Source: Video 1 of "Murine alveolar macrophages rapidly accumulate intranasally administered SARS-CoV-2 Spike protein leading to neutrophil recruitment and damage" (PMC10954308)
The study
The authors give mice recombinant SARS-CoV-2 Spike protein by several routes and use imaging and flow cytometry to ask where it goes, which immune cells take it up, and what it does to them in the short term.

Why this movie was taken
The exteriorised cremaster muscle of an anaesthetised mouse is a standard site for watching neutrophils in living tissue. The mice had an intrascrotal injection of PBS (control) or unlabelled Spike protein (5 µg) about 3-4 h before imaging. Antibodies injected into the blood mark neutrophils (green, Gr1), platelets (red, GP1bβ) and blood vessel endothelium (blue, CD31). Spike itself is not visible. The two sequences play one after the other, PBS first (about 60 min), then Spike (about 45 min), each labelled on screen. Confocal intravital imaging, about 1 frame per 30 s, optical stacks 15-25 µm deep; each sequence has a scale bar and a clock (hour:minute:second).

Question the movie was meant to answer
How do neutrophils in and around the cremaster venules compare, in number, position and behaviour, after local injection of PBS or Spike protein?

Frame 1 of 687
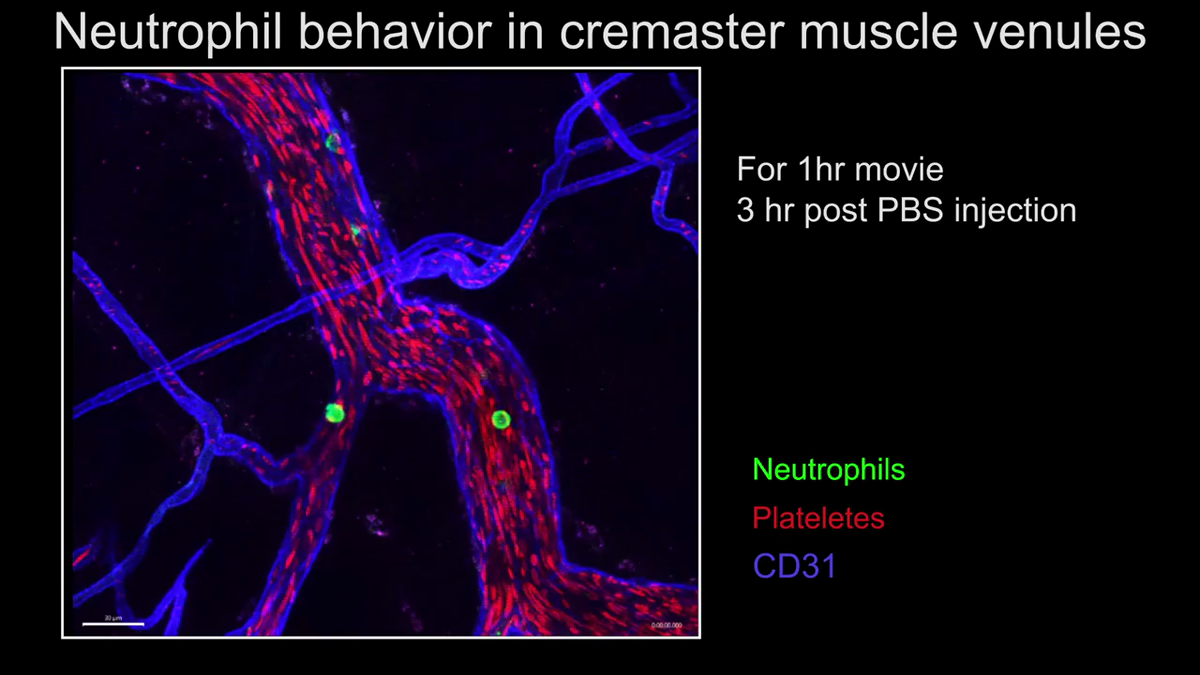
The cremaster venule is where blood neutrophils normally leave the circulation. CD31 outlines an endothelial tube that branches and is joined by narrow, capillary-sized vessels. In other work, endothelium activated by surgery or inflammation displays selectins that let neutrophils roll. Chemokines and integrins then arrest them on ICAM-1, after which they crawl, cross the endothelium and its pericyte and basement-membrane layers, and migrate into the muscle. The experiment asks whether local Spike pushes neutrophils along this sequence, and the PBS sequence sets the baseline for injection plus surgical exposure.

About three hours after PBS, the venule looks perfused and largely quiet. GP1bβ-labelled platelets fill the lumen as separate streaks along the vessel axis, as expected of cells carried by flow during scanning, and no large platelet clump blocks it. Only about four Gr1-positive neutrophils are evident: two bright, round cells, one beside the wall near the branch point and one over the lumen of the curved limb, plus two fainter ones in the main trunk. Their round outlines suggest rolling or recently captured cells rather than spread, crawling ones, but a single frame cannot separate these. No clear neutrophil lies out in the muscle, so there is no sign yet of substantial emigration.

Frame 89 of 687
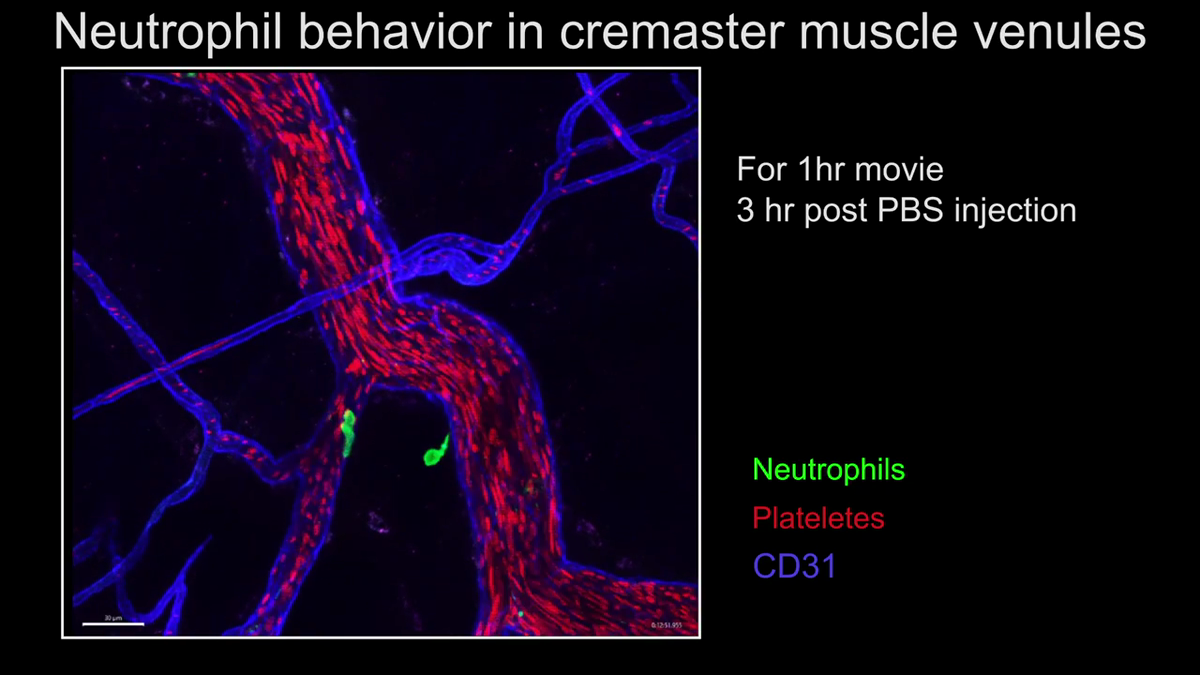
One neutrophil is crossing the venule wall, so the PBS baseline includes some emigration. It first shows as a faint patch at the inner wall of the curved limb about 4 min in, brightens there over several minutes, then bulges outward. By 12:51 its rounded body lies in the muscle, trailing a thin tail back to the wall. In other work, a retracting rear held by integrins or squeezed at the basement membrane gives this shape; the same probably applies here. Whether it was the round cell earlier over this limb cannot be told.

The neutrophil at the branch point was already arrested rather than rolling: it stays near its starting place while its round body becomes lobed, then elongated along the wall. Such polarisation suggests chemokine and integrin signalling, but the projection does not show which side of the endothelium it occupies.

Rolling has also begun, in short bouts. About four round, 8-9 µm Gr1-positive bodies line the outer wall near 5 min, and fuller groups cross the trunk and curved limb near 10 and 11.5 min, with the lumen almost clear between them. They probably slow on selectin bonds without arresting. Platelets still stream, without an evident clot.

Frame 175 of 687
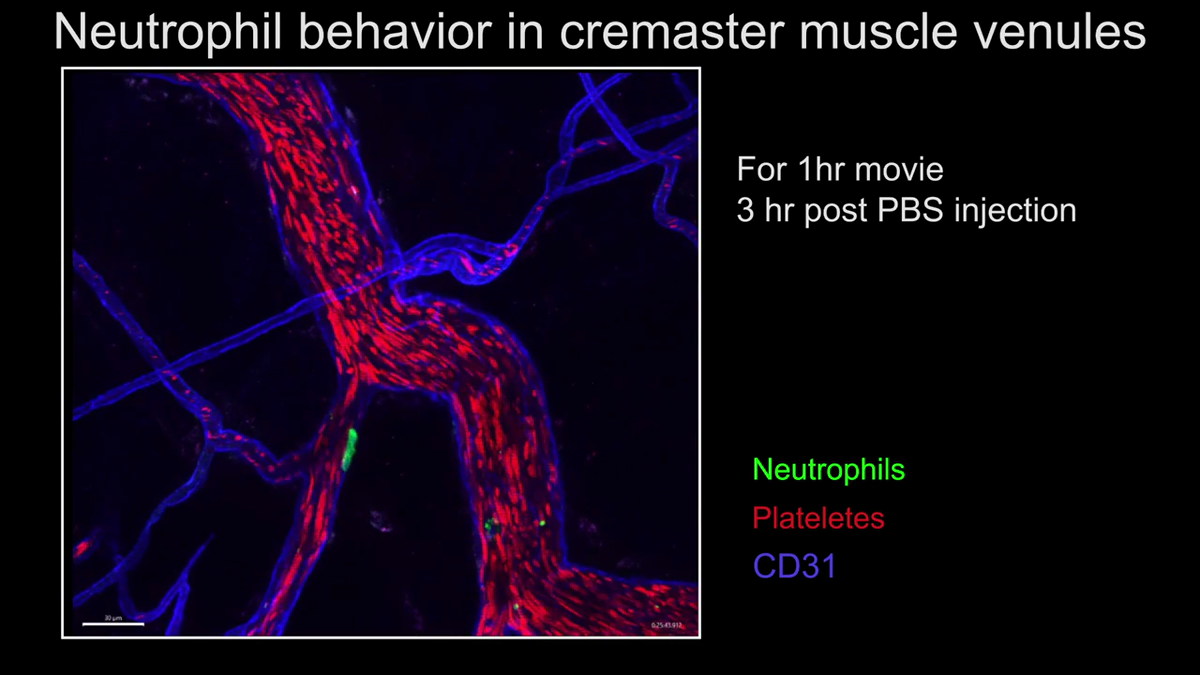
The PBS venule keeps neutrophil traffic low, and most visits end without emigration. Rolling recurs in brief bouts. About seven round Gr1-positive bodies, each 8-9 µm wide, line the trunk and curved limb near 16.5 min, a few follow near 18 and 21 min, and a row fills the side branch at 23 min. Each group has gone by the next view or two, so these cells probably roll and detach without integrin arrest. Half a minute after the last row, rows of much smaller Gr1 dots, about 3 µm, lie along the trunk and the outlet wall. They are too small for whole neutrophils and probably are Gr1-bearing particles or fragments, each recorded repeatedly as it moves.

The emigrated neutrophil is all but gone about two minutes after 12:51, leaving at most a faint trace in the muscle. It most likely crawled out of the 15-25 µm stack; nothing shows that it died or re-entered the vessel.

The branch-point neutrophil stays adherent, changes from lobed to a smoother, elongated shape, and by 25:44 has shifted only several micrometres along the branch, away from the junction. This fits slow crawling or probing, with no exit visible. Platelets still stream past without an evident clot.

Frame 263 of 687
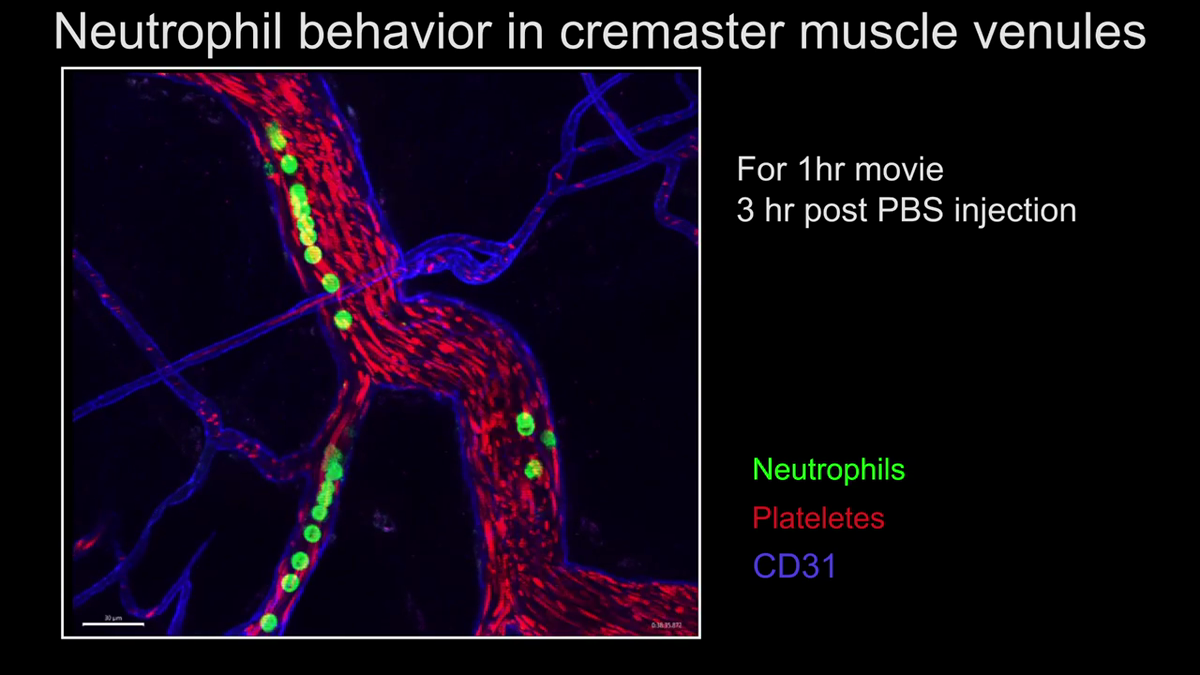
Rolling becomes heavier in the PBS venule, and a few neutrophils now arrest for minutes. Round Gr1-positive bodies pass in repeated bouts along the trunk, curved limb and side branch, strongest near 30, 35 and 38.5 min, with the lumen nearly clear between some of them. Their evenly sized, bead-like rows probably include one slowly rolling cell recorded repeatedly as the stack is scanned, so bead counts overstate cell numbers. Selectin bonds that form and break would explain the slow travel of unspread cells, and surgical exposure or PBS injection may have induced them.

One neutrophil firmly adheres at the outer wall of the curve from about 28 to 36 min, creeping only about 18 µm back toward the trunk while rows roll past. Another lodges farther along the same wall from about 36.5 min. A third crawls about 20 µm along the far side branch between 31 and 35 min. This behaviour fits integrin-dependent arrest and crawling.

The branch-point neutrophil also stays adherent throughout, changing from elongated to broad and lobed, as expected of a cell probing its substrate. No new neutrophil is evident in the muscle, and platelets keep streaming without an obvious clot.

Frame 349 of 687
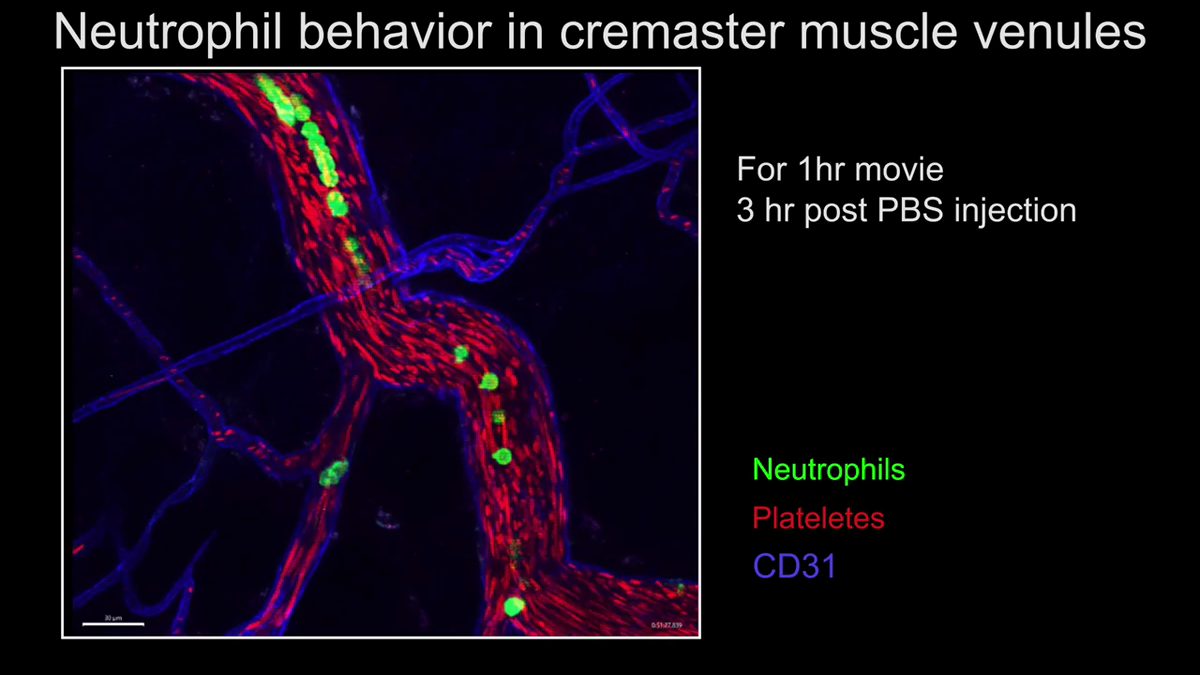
Rolling continues in strong bouts in the PBS venule, and capture still rarely becomes lasting arrest. Rows of round Gr1-positive bodies pass near 40, 43.5 and 46 min. The main lumen is nearly empty of neutrophils around 42.5 and 47 min, then rows line up again through the trunk and curved limb at about 49-50 min and at 51:28. If each row is largely one cell sampled repeatedly, touching discs mark slow stretches and wide gaps fast ones, as expected when selectin bonds form and break unevenly; several cells rolling in file remain possible.

A few neutrophils hold for longer. The one already lodged at the outer wall of the curve stays until about 41 min. Another holds at the trunk wall for nearly two minutes from 43 min, only slightly displaced, and one in the outlet limb holds for about two minutes from 45.5 min. They probably detached, since none appears in the adjacent muscle.

The branch neutrophil remains adherent through every bout, lobed, then more elongated along the branch. Such sustained adhesion with shape change fits integrin-dependent probing without visible exit. Platelets still stream freely.

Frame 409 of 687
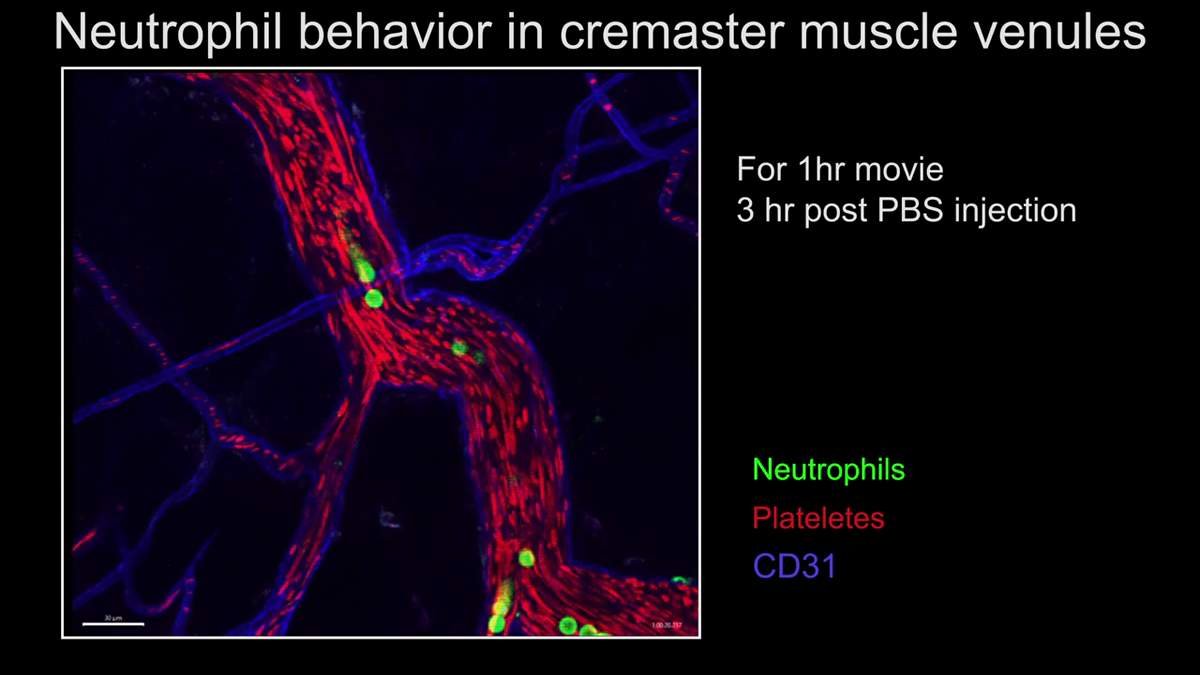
The neutrophil held for about 52 min in the side branch now leaves the vessel, the second emigration seen after PBS. From about 53 min its body swells beyond the CD31-lined wall while a narrow stalk still reaches through it, and by about 54.5 min the stalk is gone and the whole cell lies outside. It then migrates along the outer face of the branch, away from the junction, and has left the imaged field by about 59.5 min. It covers about 65 µm in 4.5 min, or about 15 µm/min, a pace typical of crawling neutrophils in other tissues and far too slow for free flow. In other work, neutrophils that have crossed the endothelium crawl along pericyte processes before leaving the wall (PMC9672103); such guidance may explain this path, although pericytes are not labelled.

In the main venule, rolling still comes in bouts. Gr1-positive rows reappear along nearly the same lane of the trunk with almost clear intervals between, suggesting that flow or adhesive endothelium guides cells there. None visibly arrests for long.

Near its end, the PBS baseline is thus intermittent rolling, a few arrests lasting minutes and two emigrations, with platelets still streaming and no evident clot.

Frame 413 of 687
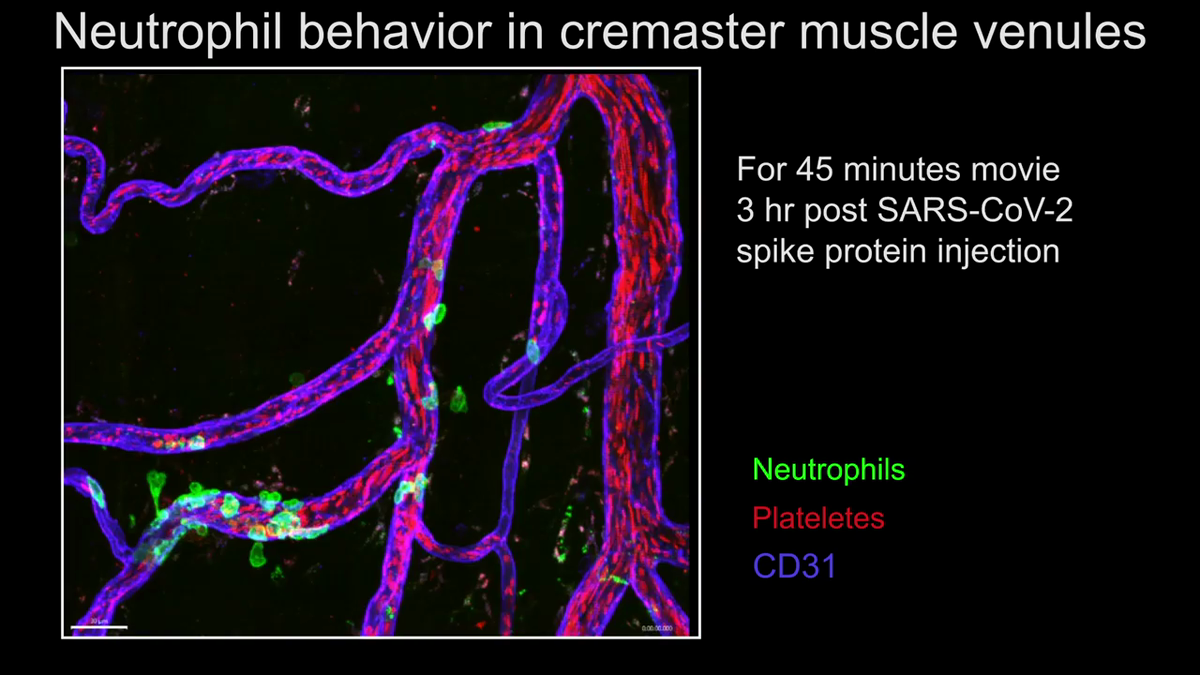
The recording now moves to a different mouse and field, about three hours after Spike, where neutrophil recruitment is already well advanced at 0:00:00. Roughly 20-30 Gr1-positive cells are present, many in one short venule segment. There they overlap the CD31-lined wall or bulge outside it, and a few stalked or pear-shaped bodies look caught during or just after exit. At least one lobed neutrophil lies free in the muscle between vessels. A single frame cannot establish arrest or direction, but these irregular outlines suggest adherent, migrating cells, unlike the round, bead-like rollers after PBS.

The clustering suggests a local exit hotspot: the widest venule is nearly free of neutrophils. In TNF-stimulated cremaster venules, about 70% of such hotspots lie beside perivascular mast cells and fewer than 20% beside macrophages, with ICAM-1 and CXCL1 enriched on the nearby pericytes (PMC9672103). Spike may trigger something similar here, directly or through resident cells, none of which are labelled. Vessel calibre also differs between fields, so the contrast is not purely treatment. Platelets remain separate streaks in most vessels, without an evident occluding clot.

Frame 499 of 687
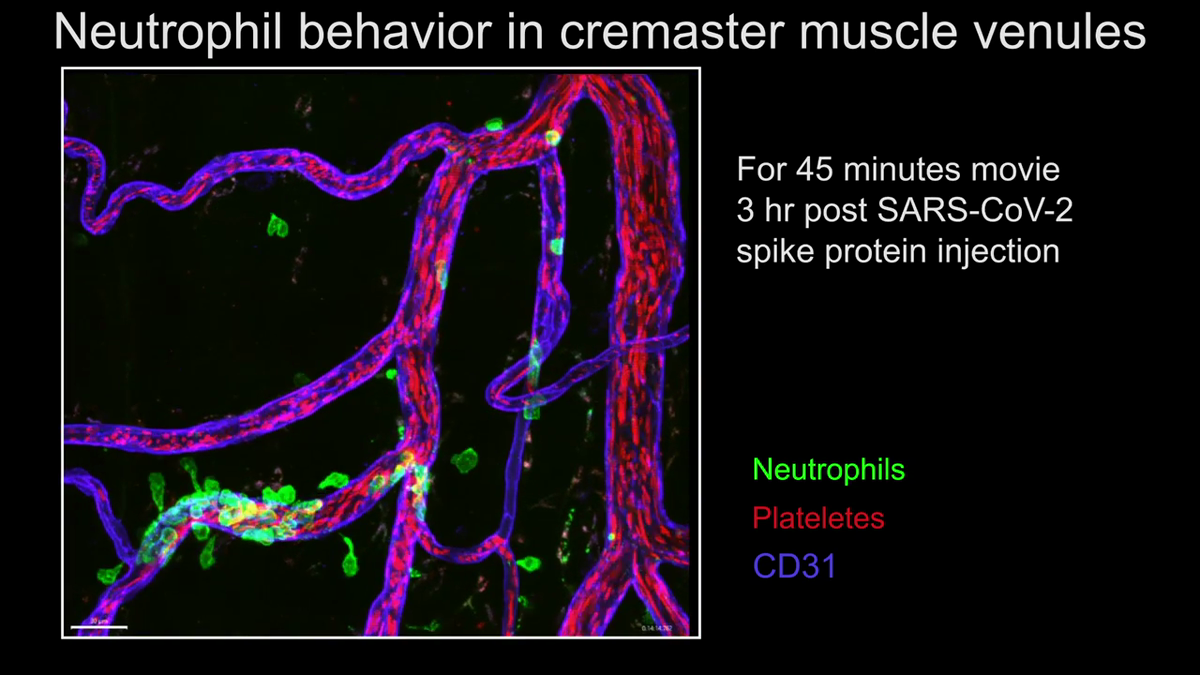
After Spike, neutrophils go past rolling into sustained adhesion and emigration, which the opening frame alone could not establish. The crowded venule segment stays packed for the full 14 min, and occupation extends toward the junction, where a few adherent cells become a tight group. More neutrophils now lie just outside the segment; several are pear-shaped with tails toward the vessel, as expected when the rear releases last.

One stalked neutrophil present at the start shows what follows exit. It lets go of the crowded segment within about 1 min, passes over or under the side venule by about 3 min, and migrates into the muscle beyond at roughly 16 µm/min, without re-entering the blood.

Exit is not confined to this hotspot. At about 7-8 min a neutrophil adherent at the trunk wall emerges into the muscle, facing the looped narrow vessel. The cell already there presses onto the loop's bend for about 2 min, then withdraws with a trailing tail, and the two meet near 12 min. Another neutrophil shifts back and forth inside the narrow vessel, suggesting crawling rather than passive carriage.

Chemokines from activated resident cells or endothelium could sustain this. Gr1-GP1bβ overlap in the cluster may mean contact or mere projection; platelet streaks persist, without evident occlusion.

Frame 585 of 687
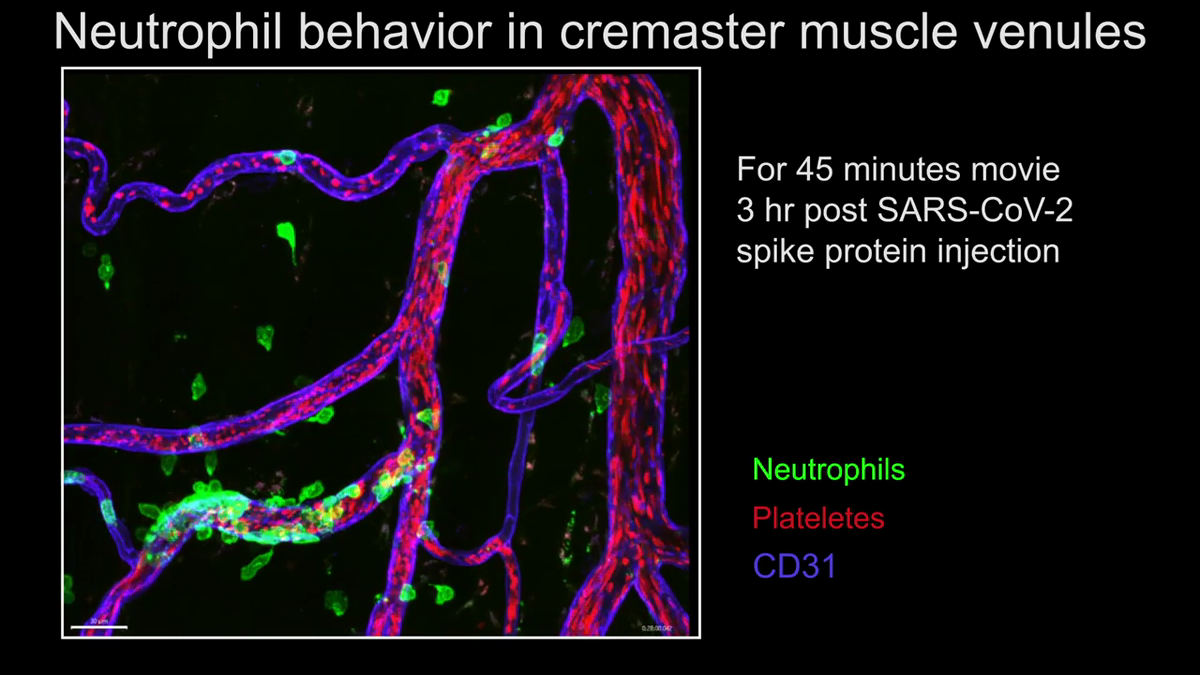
By about 28 min, Spike-associated recruitment has moved beyond exit at one hotspot into dispersal through the muscle. The crowded venule remains packed, and adherent neutrophils now fill the stretch toward the junction. Gr1 rows cross that stretch briefly at 15-16 min, so rolling cells may still supply the cluster, and adhesive signals seem to be spreading along the endothelium.

A dozen or more neutrophils now lie clear of vessels, up from about nine. Blood vessels do not stop them. One bright cell leaves the crowded segment near 18 min, passes over or under the side venule at about 19-20 min, then slows and stretches out a thin tail. An earlier emigrant creeps along the outside of the winding vessel from about 20 min, crosses at the upper junction and enters new muscle near 24.5 min. Others move along the outside of the looped vessel. These varied routes resemble interstitial searching more than swarming.

One neutrophil beside the trunk changes differently: its Gr1 label breaks into a ring of dots near 22.5 min, then scattered specks. Fragmentation, label clustering and internalisation are all possible.

Adhesion is not always a prelude to exit: a mid-trunk neutrophil barely moves throughout. Platelets thin briefly in the side venule but return by 28 min, arguing against lasting occlusion.

